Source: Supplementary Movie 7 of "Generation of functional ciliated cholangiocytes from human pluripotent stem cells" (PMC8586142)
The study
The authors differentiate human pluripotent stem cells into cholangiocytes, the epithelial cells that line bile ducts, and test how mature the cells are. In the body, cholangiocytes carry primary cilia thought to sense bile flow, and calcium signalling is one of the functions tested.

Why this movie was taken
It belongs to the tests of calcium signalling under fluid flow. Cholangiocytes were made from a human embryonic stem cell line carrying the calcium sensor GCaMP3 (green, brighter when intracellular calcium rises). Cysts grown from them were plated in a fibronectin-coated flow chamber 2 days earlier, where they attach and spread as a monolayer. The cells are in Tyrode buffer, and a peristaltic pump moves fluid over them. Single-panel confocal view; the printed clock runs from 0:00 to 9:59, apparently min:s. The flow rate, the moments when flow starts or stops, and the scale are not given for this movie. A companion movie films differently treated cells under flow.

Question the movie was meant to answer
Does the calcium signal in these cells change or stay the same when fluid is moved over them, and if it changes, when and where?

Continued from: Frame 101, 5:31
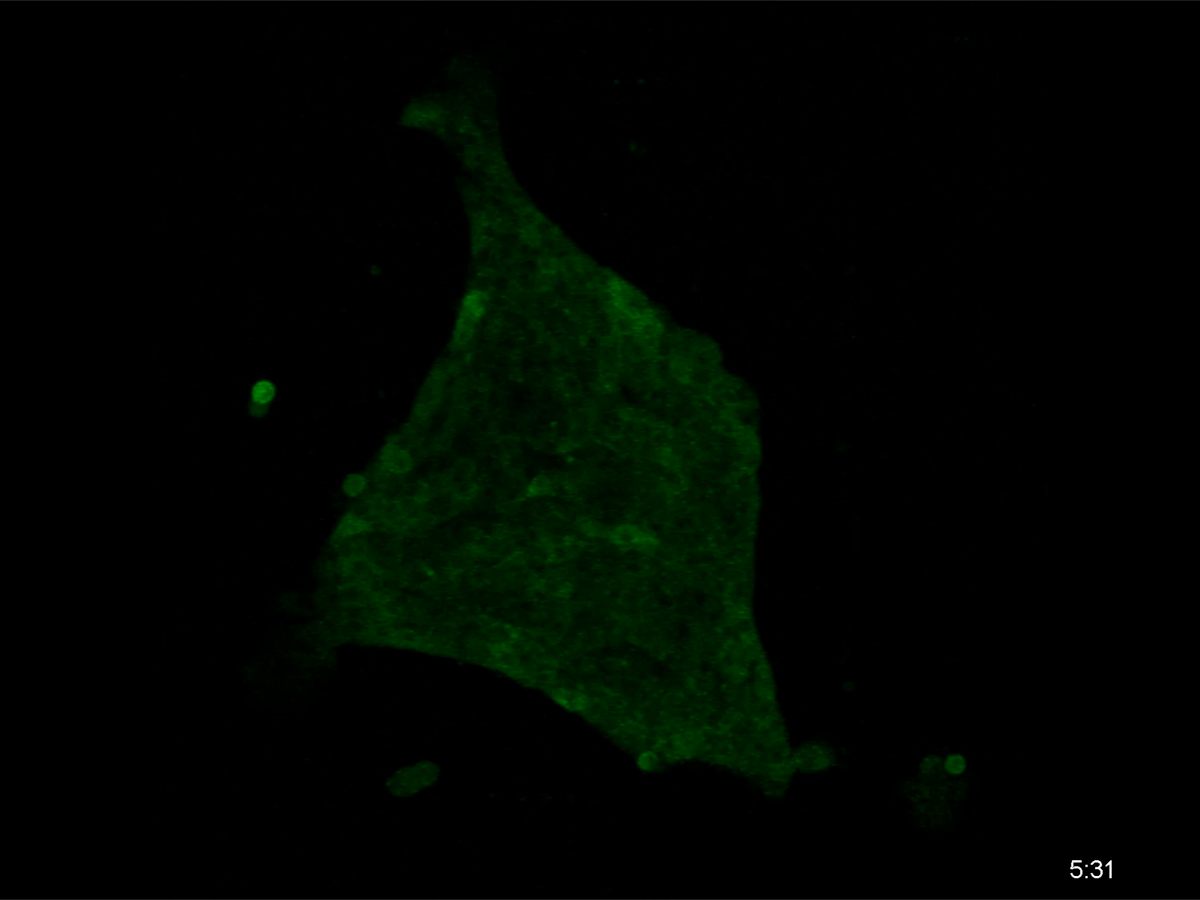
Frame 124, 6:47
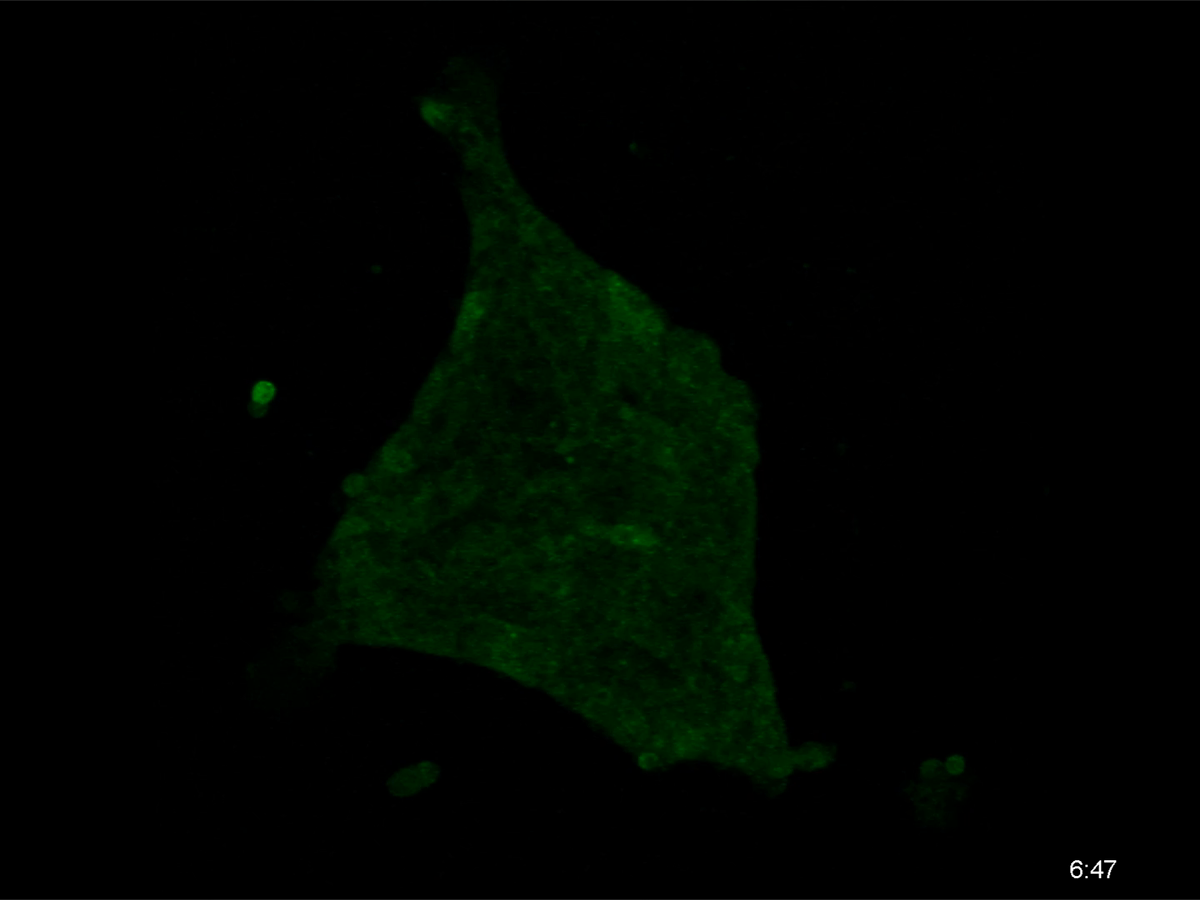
The cholangiocytes settle further toward low calcium, to about 1.4 times the starting GCaMP3 level, with no new transient or wave over these 76 seconds. The lower-margin cell or pair finishes its decay and merges with its neighbours, completing a slow, unshared rise and fall that favours a calcium event over fixed sensor content. The small interior cell also fades, mostly by 5:57, while the elongated patch just below it persists, so its slow calcium rise has probably ended too. The wedge-shaped cell dims again, and the shoulder keeps only a modest excess over the rest of the sheet.

The clearest change is in shape: the cell protruding upstream from the neck draws in steadily from 5:31, becomes a compact knob by about 6:14 and then holds. It is probably losing its remaining adhesions and retracting by actomyosin contraction, perhaps helped by flow pushing it toward the island. It looks brighter as it shortens, but its total signal falls, so bunched cytoplasm is enough to explain this without a calcium rise.

Particle rows continue through 6:34, so the sheet quietens while buffer is still moving, consistent with adaptation.

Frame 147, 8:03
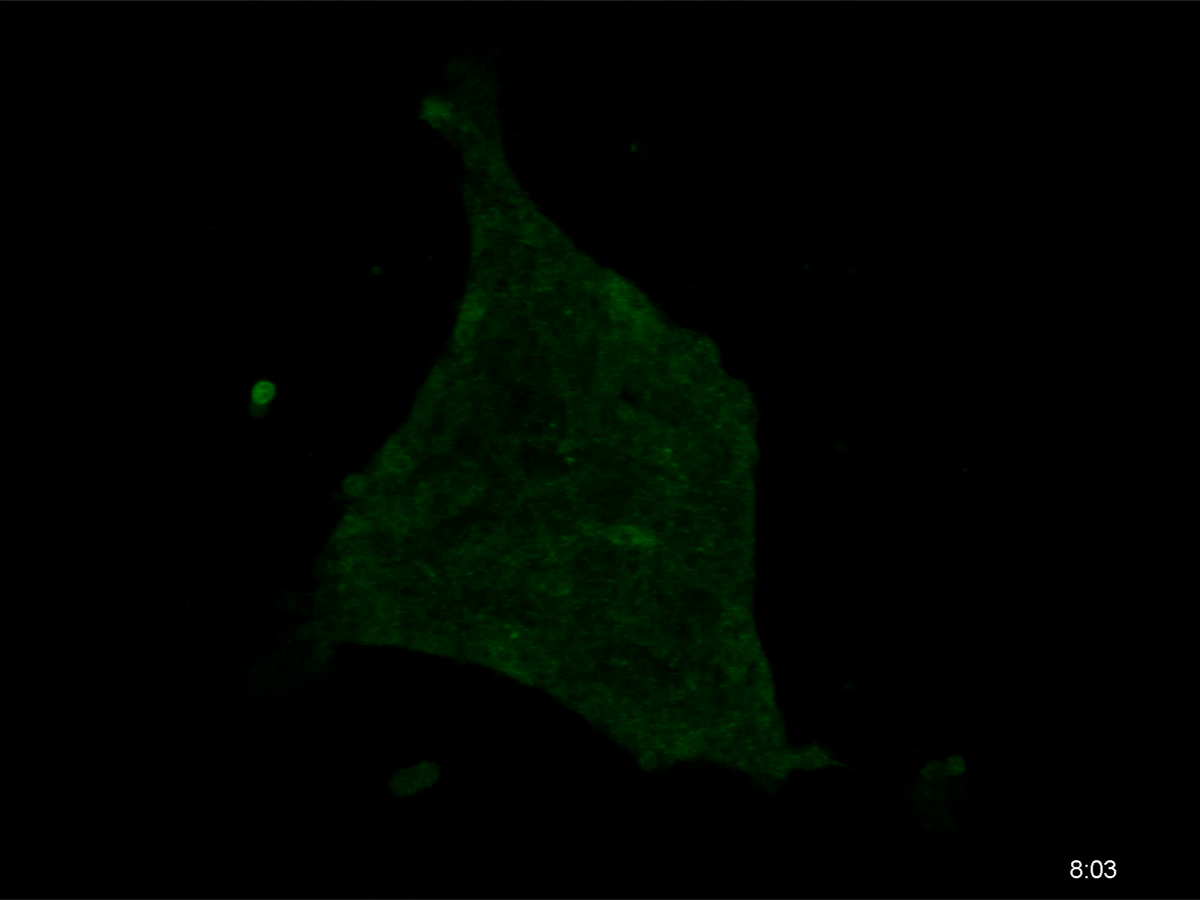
The cholangiocytes are now close to quiet, with GCaMP3 easing from about 1.4 to 1.3 times its starting level over these 76 seconds and no new transient or wave. Particles still pass downstream of the island at 7:37, so continuing flow provokes no renewed calcium activity, although they are sparser than before. The shoulder patch and the wedge-shaped cell lose a little more of their excess, consistent with pumps holding calcium low after entry has eased. The detached bodies beyond the lower corners dim too, so a small share of this loss could be bleaching or focus drift.

The elongated central patch keeps its place and most of its brightness. That persistence favours thicker cytoplasm or higher sensor content over a calcium event.

The neck cell stays short and compact and dims only about as much as the sheet, so its retraction has stopped and it has not re-spread. At the downstream lower corner, a fine thread runs out from the protruding cell by 8:03 toward the detached cells beyond, possibly a retraction fibre or a thin protrusion.

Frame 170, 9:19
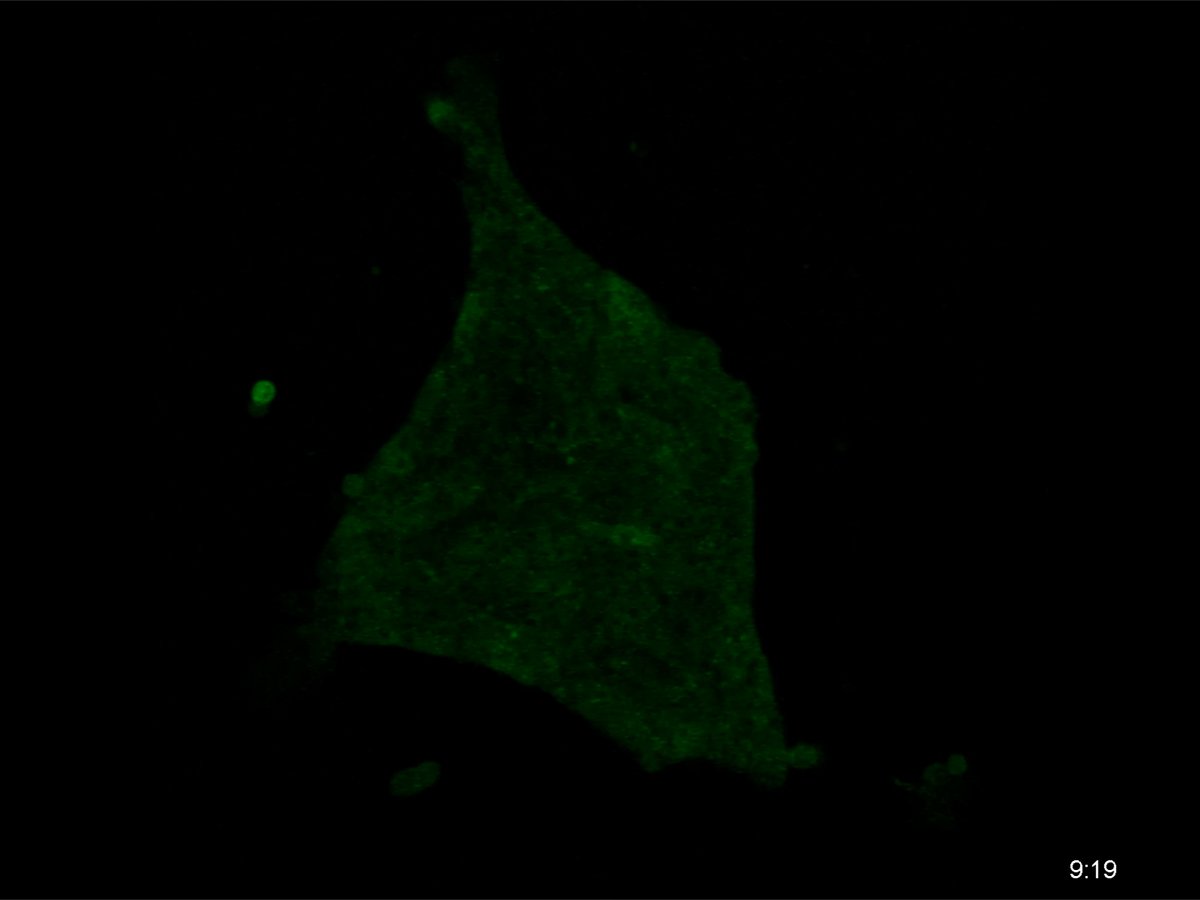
The cholangiocyte protruding from the downstream lower corner retracts after a thread tethering it to the detached cells beyond gives way, with calcium rises around the event. The thread lengthens into view until it bridges the gap by about 8:40. It has parted near the protruding cell by 8:43. The cell's GCaMP3 signal flickers up at 8:10, climbs again by 8:36 while the thread still holds, peaks at about 8:43 to 8:49 and fades by 9:06, as the cell shortens into a rounded knob by 9:19. The rise therefore seems to start just before the break, as it would if tension were opening stretch-activated channels, or if calcium were driving contraction through calmodulin and myosin light-chain kinase. The thread's remnant stays attached to the detached cells and draws back toward them, showing that it was under tension.

A separate small patch just below the shoulder lights up from 8:10 to about 8:23 and is gone by 8:29. It stays in place, so it is probably a local calcium transient, not passing debris. Neither event spreads to neighbours. Particle rows still pass at 8:53 and 9:06, yet the rest of the sheet stays dim, so activity under flow remains sparse and confined to cells at or near the edge.

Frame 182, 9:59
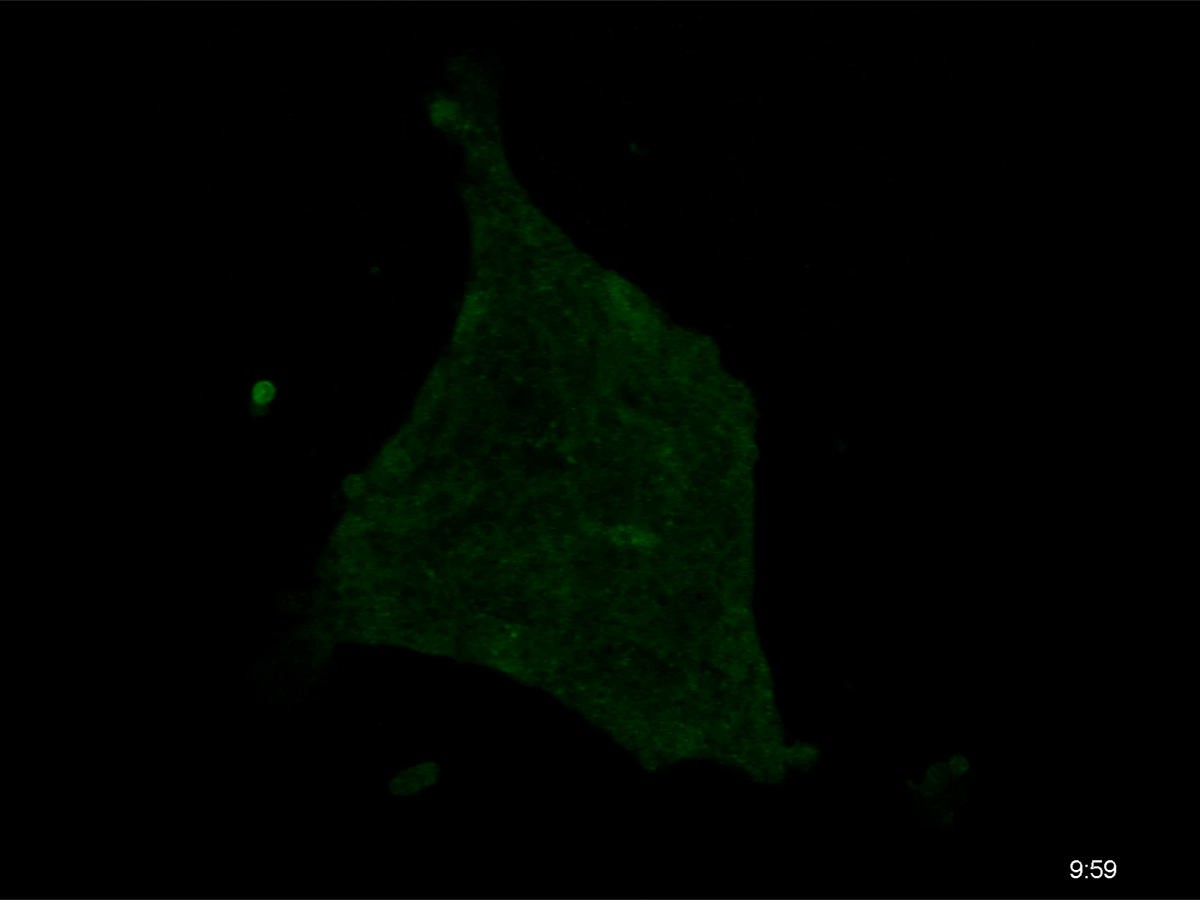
The cholangiocytes end the movie quiet: over these last 40 seconds GCaMP3 stays low across the sheet, about 1.2 times its starting level, with no cell flashing and no wave. The retracted cell at the downstream lower corner dims a little further and stays short, so its calcium event was not followed by another and the cell has not re-spread. The elongated central patch persists, again favouring thickness or sensor content over active signalling. A faint row of dots off the lower margin at 9:32 suggests buffer was still moving.

Taken together, the sheet shows a nearly fourfold, shared GCaMP3 rise that begins about 15 seconds after particles first move at 0:30, peaks near two minutes, halves by about 3:15 and then decays slowly under flow, with a few isolated cell events. That pattern fits a strong but adapting flow response, probably entry or ATP signalling later balanced by pumps. The end level lies just above the start, so bleaching has not driven it below baseline. The pump's start is inferred from particles, and this movie alone cannot show that flow caused the rise or whether cilia were involved.

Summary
In bile ducts, cholangiocytes may sense flow by bending cilia (PMC3168917), by ATP signalling or through stretch-activated channels such as Piezo1 (PMC8548913). GCaMP3 reports the resulting calcium, not the route. The stem-cell-derived sheet is dim and steady until particles start to drift past at 0:30. It brightens together from about 0:47, passes half its rise near 1:16, peaks at nearly four times its starting level between about 1:46 and 2:02, and falls without a lasting plateau. Half of the gain is gone by 3:15 while particles still pass. By 5:31 the level is about 1.6 times the start, and at 9:59 about 1.2 times. No front crosses the sheet, though the neck rises about 12 seconds before the lower margin. The shoulder and side margins rise highest, not first. That course fits calcium entry or release that adapts as pumps restore baseline. A few cells brighten alone: in the neck before flow, on the lower margin from 4:05, on the downstream margin at 4:18, just below the shoulder at 8:10, and at the retracting lower corner around 8:43.

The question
Yes, calcium changes when fluid moves. GCaMP3 rises in all regions of the sheet about 15 seconds after particle rows first appear, most strongly in the shoulder, wedge-shaped cell and side margins (five to six times) and least in the centre (under three times), then declines under continuing flow. Focus shifts are too small to account for this: the outline holds, a fixed fragment keeps its brightness, and a sudden focus-like jump of faint patches at 2:02 leaves the sheet unchanged. In the companion movie of non-ciliated cells, particles begin to move at about 0:28 but the sheets' mean signal stays within a few percent for ten minutes. That supports flow as the cause and is consistent with cilia being needed. It is one field, the cells were treated differently, and no cilia are labelled here, so cilium dependence is suggested, not proved. Whether the cilium itself is a calcium-based flow sensor is still debated (PMC7583801).

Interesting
1. The fourfold flow response is about as large as the rise in the study's separate movie with added ATP (roughly three to five times), but slower: about 45 seconds from first lift to 90% of peak, where ATP takes tens of seconds at most. The delay and near-synchrony may mean that flow releases ATP that then builds up. Apyrase or a P2 receptor blocker during flow would test this.

2. A sharply bounded group of shoulder cells responds more strongly than its neighbours and then fades with them. It may be a clone with more sensor, or cells more mature or responsive. A ratiometric calcium indicator, followed by staining for cilia and purinergic receptors, would separate these.

3. The lower-corner cell is tethered to neighbouring cells by a thread that parts at about 8:43. Its calcium begins to rise just before, and the cell then rounds up. Tension may open stretch-activated channels, or calcium may drive myosin contraction. I am confident of the events, less so of the causal order. Faster imaging with BAPTA-AM, blebbistatin or GsMTx4 could test it.

4. Detached rounded bodies also brighten during the rise, and one lobe of a touching pair rises again after 2:49 and stays high. Such separate courses suggest living cells responding to shear or ATP, one perhaps losing calcium control. A viability dye plus apyrase would tell.

